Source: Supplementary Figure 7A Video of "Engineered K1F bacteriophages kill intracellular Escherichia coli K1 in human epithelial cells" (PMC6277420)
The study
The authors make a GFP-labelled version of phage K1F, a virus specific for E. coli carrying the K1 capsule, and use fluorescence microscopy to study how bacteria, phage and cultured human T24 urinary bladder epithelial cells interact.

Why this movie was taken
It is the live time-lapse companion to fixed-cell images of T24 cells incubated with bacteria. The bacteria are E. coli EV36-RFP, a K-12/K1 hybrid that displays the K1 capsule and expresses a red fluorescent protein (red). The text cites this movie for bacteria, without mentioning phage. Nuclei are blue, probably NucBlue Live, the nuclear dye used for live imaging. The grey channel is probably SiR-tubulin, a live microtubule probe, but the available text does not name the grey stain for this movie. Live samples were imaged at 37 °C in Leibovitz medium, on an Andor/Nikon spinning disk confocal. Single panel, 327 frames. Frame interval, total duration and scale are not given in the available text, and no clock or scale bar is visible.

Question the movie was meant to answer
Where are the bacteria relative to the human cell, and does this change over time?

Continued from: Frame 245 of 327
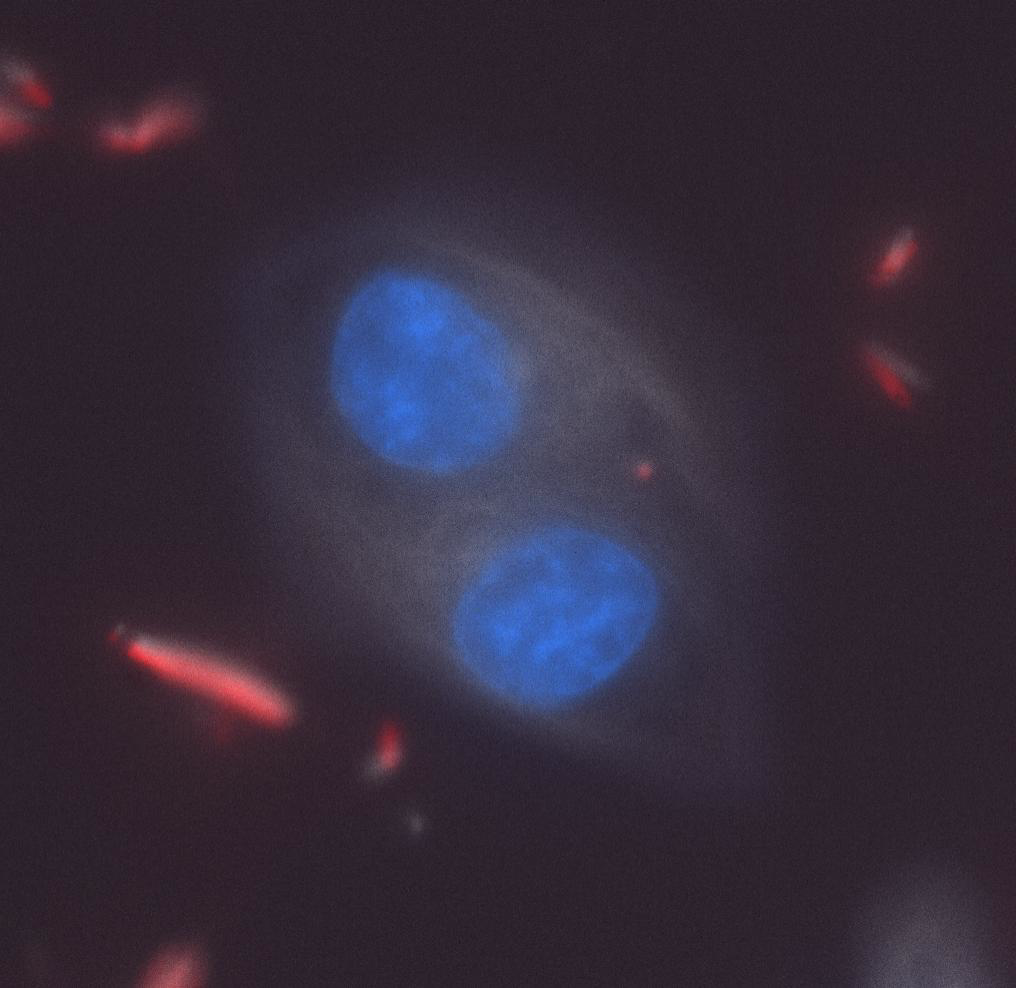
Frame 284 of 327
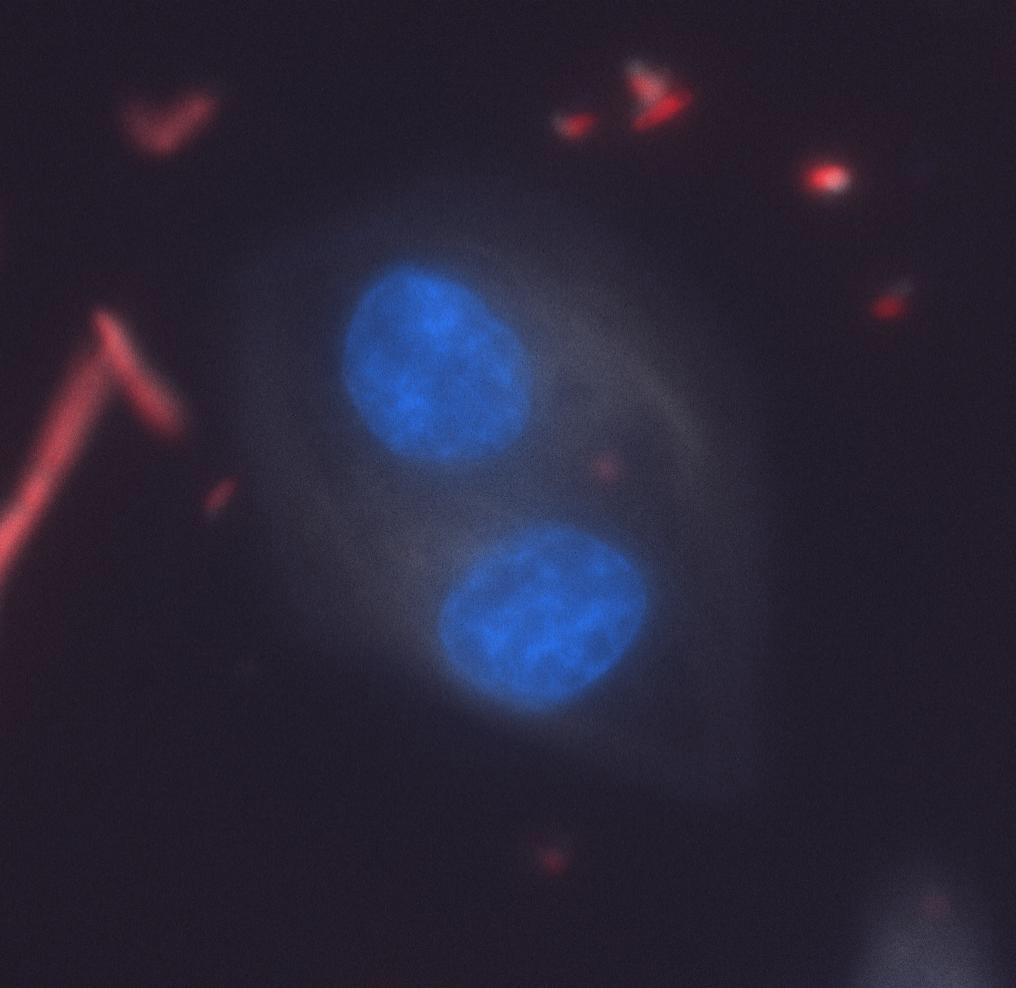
The T24 cell appears to draw its RFP spot further inward. The spot first creeps with the turning interior, then reaches out to the tip of the fibre arc again at about frame 273. From there it moves back by about a quarter of a nuclear length, so that by frame 284 it lies toward the region between the nuclei. The nuclei hardly move during that return. The spot also blurs while the nuclei stay sharp, so it has probably changed depth. A second outward and inward excursion modestly strengthens the case for a vesicle switching between kinesin and dynein, but surface-bound material remains possible. Over the whole interval the nuclei slide slowly in opposite directions at a similar separation, perhaps turned by the cytoskeleton.

The long rod swings and leaves with no capture; its tiny body still sits at the tip at frame 251, supporting a tethered bleb or minicell. The kinked rod outside the upper flank keeps its place while tilting in and out of focus, suggesting attachment to the coverslip at one point. Two other rods pass it roughly in line, then fold into a V, implying a hinged end-to-end contact or overlap. Several short rods gather beyond the opposite flank without touching the host.

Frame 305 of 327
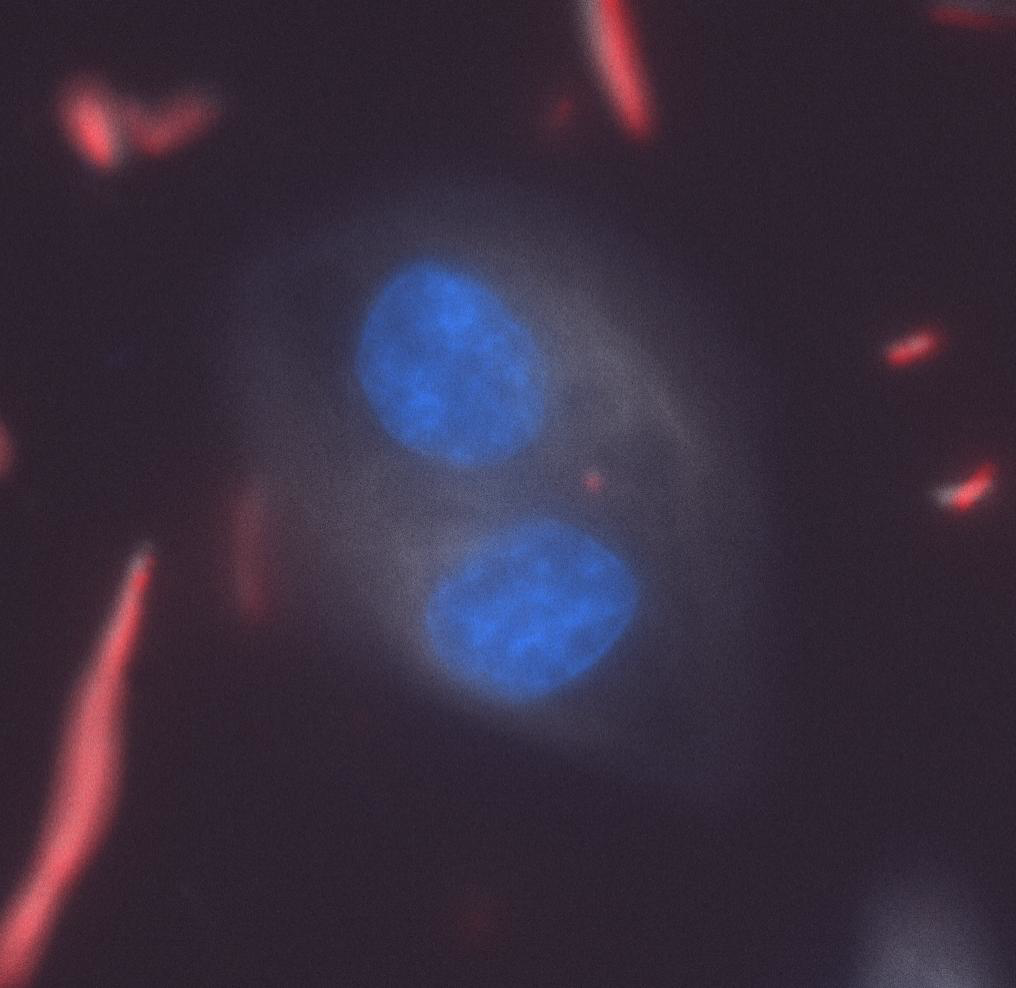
The T24 cell's interior seems to be turning slowly: one nucleus slides toward the RFP spot's side and the other away, extending their earlier opposite movement while the distant cell stays put. The nuclei also draw slightly closer together. The spot wobbles and drifts a little further in between them. Its small shift along the cell is what rotating cytoplasm would carry, and its inward shift accompanies the nuclei closing up, so this interval needs no separate dynein step. The spot also sharpens again while the nuclei remain in focus, placing it near their depth. That modestly favours internalisation, though surface material at that depth remains possible.

The two rods in the V part by frame 291, so their hinge was a brief contact or overlap. The long one draws back, while the shorter probably becomes the blurred rod that reaches the faint host margin by frame 298. It stays there, still reorienting at frame 305: loose contact or passage above the cell, but not demonstrated adhesion or entry. The kinked rod keeps its place as another joins it, again suggesting coverslip attachment.

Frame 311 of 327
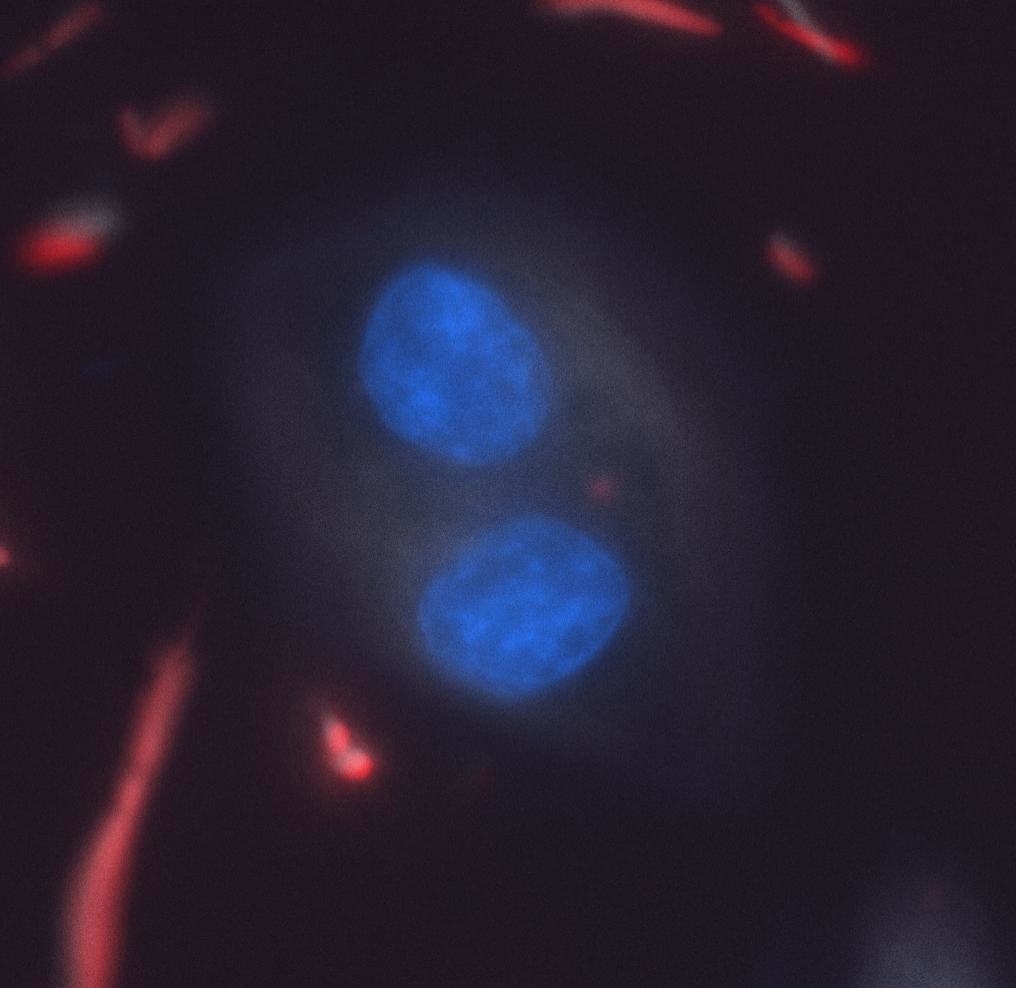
The rod that lay over the T24 cell's faint margin was not captured. It swings away from the host at frame 306, sharpens in the medium with one end close to the long filament at frames 307 and 308, then separates, tilts, and ends almost end-on outside the lower host edge. So the possible host contact at frame 305 was transient at most, and bacterium-to-bacterium contact is no firmer. The filament itself pivots slightly and shows a narrowing along its length, which could be a chain or incomplete division, or two overlapping rods.

The kinked rod holds its place while its companion swings away, again suggesting coverslip attachment. A small bacterium sharpens near the opposite flank but stays outside the dense cytoplasm.

The nuclei continue their slight opposite slide. The host-associated RFP spot only wobbles and ends fainter as the whole scene darkens, so this interval adds no evidence for transport or RFP loss.

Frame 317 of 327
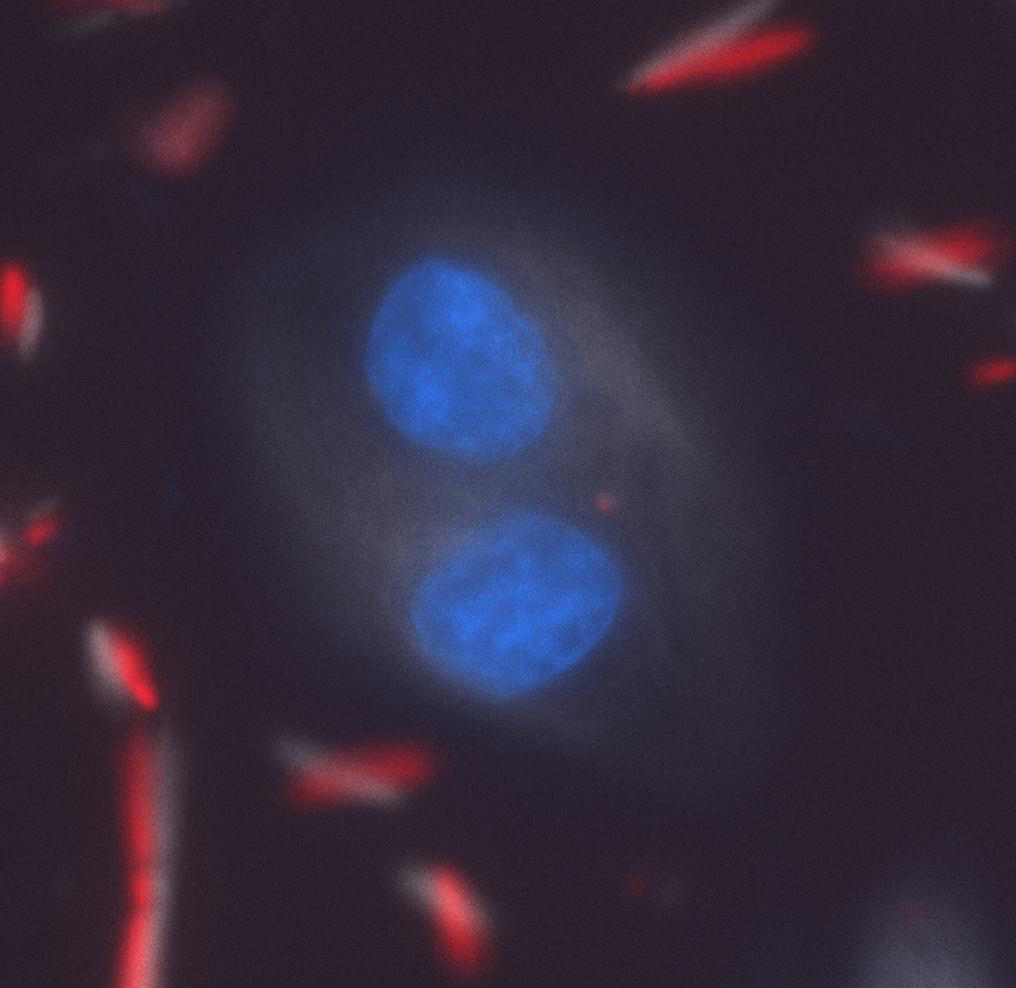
The bacterium beside the T24 cell's lower edge resolves into two rods, so the "almost end-on" body in my last note was probably a tilted, overlapping or joined pair. They open into a V at frame 312, lie side by side by 313, then drift apart. Late release of daughters could look like this, but so could a brief encounter. One lingers blurred and turning near the edge, uncaptured; the small bacterium by the opposite flank tumbles away.

The long filament swings more upright and its end withdraws from the host. Its narrowing travels with it, favouring a chain or incomplete division over chance overlap. A short rod arrives from the medium and ends close to the filament's tip, without proven contact.

The nuclei slide slightly in opposite directions, and the host-associated RFP spot shifts until about frame 314 in the direction a turning cytoplasm would carry it. It moves somewhat further than the nuclei, so independent motion may contribute. Its sharp return argues that its earlier fading was not RFP loss.

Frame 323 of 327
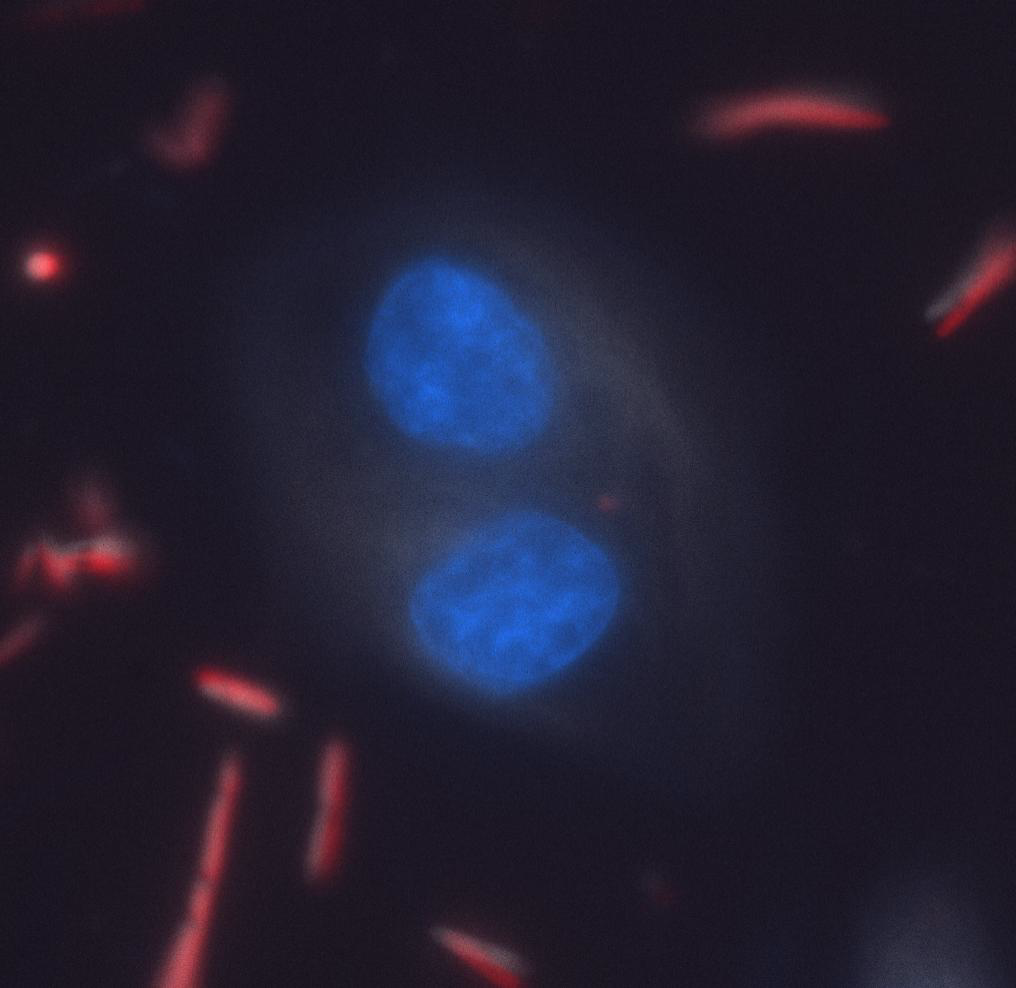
The bacteria again bind each other, at most briefly, rather than the T24 cell. The short rod near the long filament's tip seems to meet it end to end and pivots there from one side through upright to the other as the filament swings. By frame 323 it lies crosswise, with clear medium between them. That fits a weak polar contact, or overlap in projection, rather than a dividing cell. The filament's narrowing persists along its length, still favouring a chain or incomplete division.

A clump of several short rods moves in from the medium opposite the lower nucleus. Its members jostle but travel together, so they are probably loosely stuck to one another or to shared material; the clump has not reached the host. The rod near the lower edge swings upright without being captured, and the kinked one stays put.

The nuclei barely move. The host-associated RFP spot holds beside the lower nucleus, its dimming shared by the scene, so transport has paused and uptake remains unproven.

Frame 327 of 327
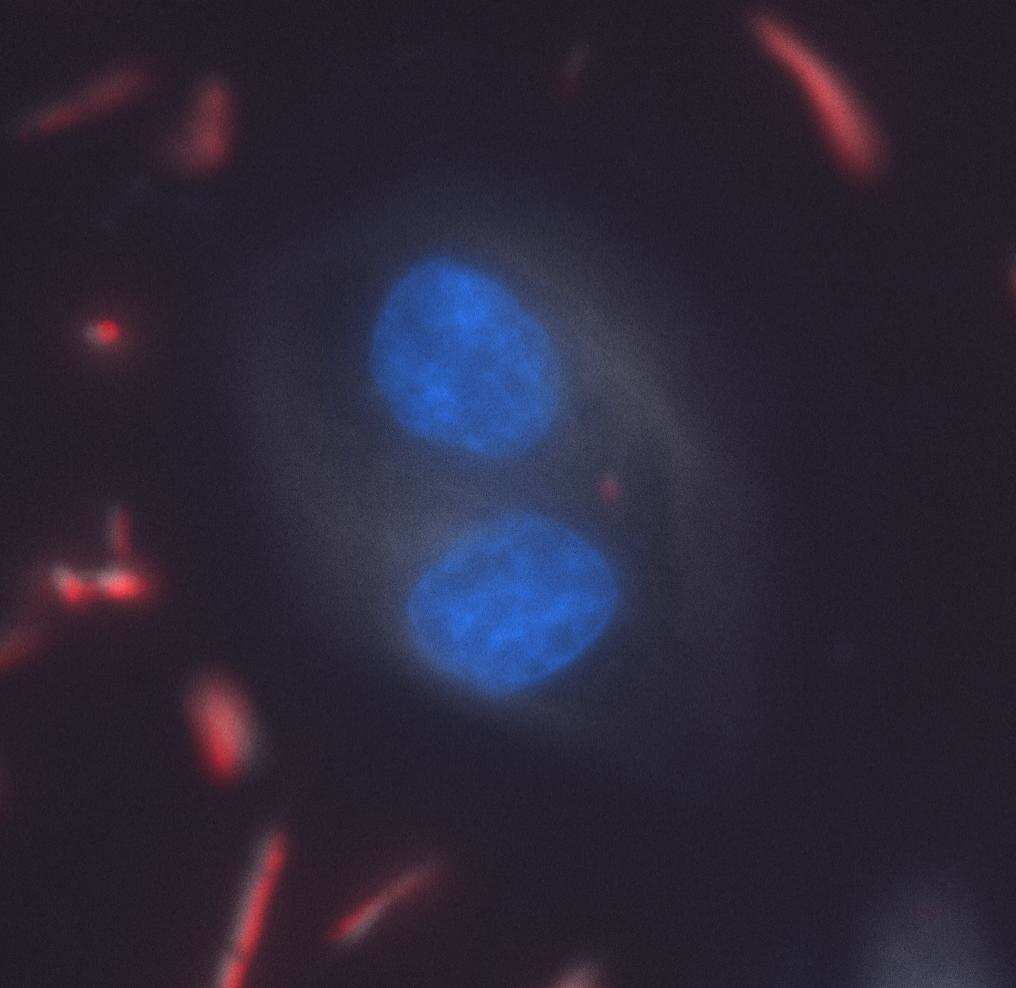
The T24 cell ends the movie with no newly captured bacterium and one small RFP spot in or on it, but it is broader and flatter than at the start, with its two nuclei nearly stacked one above the other. The spot holds until a slight shift away from the lower nucleus in the last two frames, about the size of its usual wobble. Its path over the movie fits vesicle transport plus cytoplasmic turning, but uptake and bacterial identity remain unproven.

The free bacteria keep tumbling. The short rod dips toward the filament's tip, then turns steeply and blurs as the filament withdraws, so their contact was weak at most. The rod near the lower host edge tilts and moves away. A round body opposite the upper nucleus opens into a rod and then foreshortens again, showing how briefly a free bacterium stays end-on. The clump sharpens into short rods meeting at angles and still moves together, favouring loose sticking, but clear medium separates it from the host. The nuclei stay uncondensed and the probable tubulin arc persists, with no visible host damage.

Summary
An RFP-expressing, K1-capsulated bacterium must approach and adhere to a T24 cell before it can be taken up. Here free bacteria rarely progressed beyond close passes. They tumbled, flexed and changed depth, with brief bacterium-to-bacterium contacts around frames 97, 137–151 and 284–323, but none was seen to be captured. Rods overlapped or reached the host outline near frames 110–117 and 298–305, then left. In another bladder cell line, the K1 capsule hindered attachment and invasion and unencapsulated cells entered preferentially [PMC4468546]; that may apply here, but no capsule-free control tests it.

One compact RFP spot stayed with the host from frame 1 to 327. It jumped outward at 33–36 and again at 207–222, stepped inward by 225, touched the fibre arc once more at 273, then moved in between the nuclei's outer flanks and the probable tubulin arc. The host was not static. It broadened by about a fifth across its short axis, mostly between frames 50 and 157. One nucleus turned about 65° on its own axis, mostly between frames 50 and 215. The line joining the paired nuclei, probably sharing one cytoplasm, turned by roughly 45°, mostly after frame 150. The spot travelled around their midpoint in the same direction, so cytoplasmic turning explains much of its path, but not its quick steps. The host stayed unblebbed, its nuclei uncondensed.

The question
The movie answers this partly. It clearly shows that nearly all bacteria in view are extracellular at the start and remain so: frames 1, 130, 178, 284 and 327 show rods in the surrounding medium, with positions that change continually and no lasting host attachment. The RFP spot over the cytoplasm is present in all five frames and changes place within the cell outline. Its long retention, and its movement with the turning interior, favour an internal location. However, it was there before recording began, is smaller than the rods, and could be debris or surface-bound. No entry event is shown, and without a membrane marker or z-stack, uptake remains unproven. In other work, the same EV36-RFP strain was found inside cultured human brain endothelial cells [PMC7264188], so an internal bacterium is plausible.

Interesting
1. The host spreads while its nuclei turn, and the distant cell stays nearly put after an early stage step. Only one nucleus spins clearly on its own axis, so this is not a rigid rotation of the whole interior. Dynein and microtubules, or slow cell reshaping, could drive it. I am confident of the turning, fairly confident of the spreading (a focus shift may exaggerate the early part), and unsure of the cause or any link to bacteria. Tracking nuclei, organelles and cell edge in uninfected and dynein-inhibited cells would test it.

2. The RFP spot makes fast steps (33–36, 207–225, 273–284) that nuclear turning does not explain. It could be a vesicle switching between motors. I have good confidence in independent motion, low in this mechanism. Membrane and LAMP1 markers, z-stacks, outside-only anti-K1 staining and nocodazole would separate the options.

3. Some bacteria are very long, with persistent gaps or narrowings (117–156, 311–323), and one carries a tiny RFP body at its tip (about 207–251). Delayed division and polar minicell formation are possible. I am confident of the length, unsure of the cause. Membrane dye, DNA stain and FtsZ imaging, with bacteria grown without host cells, would help.

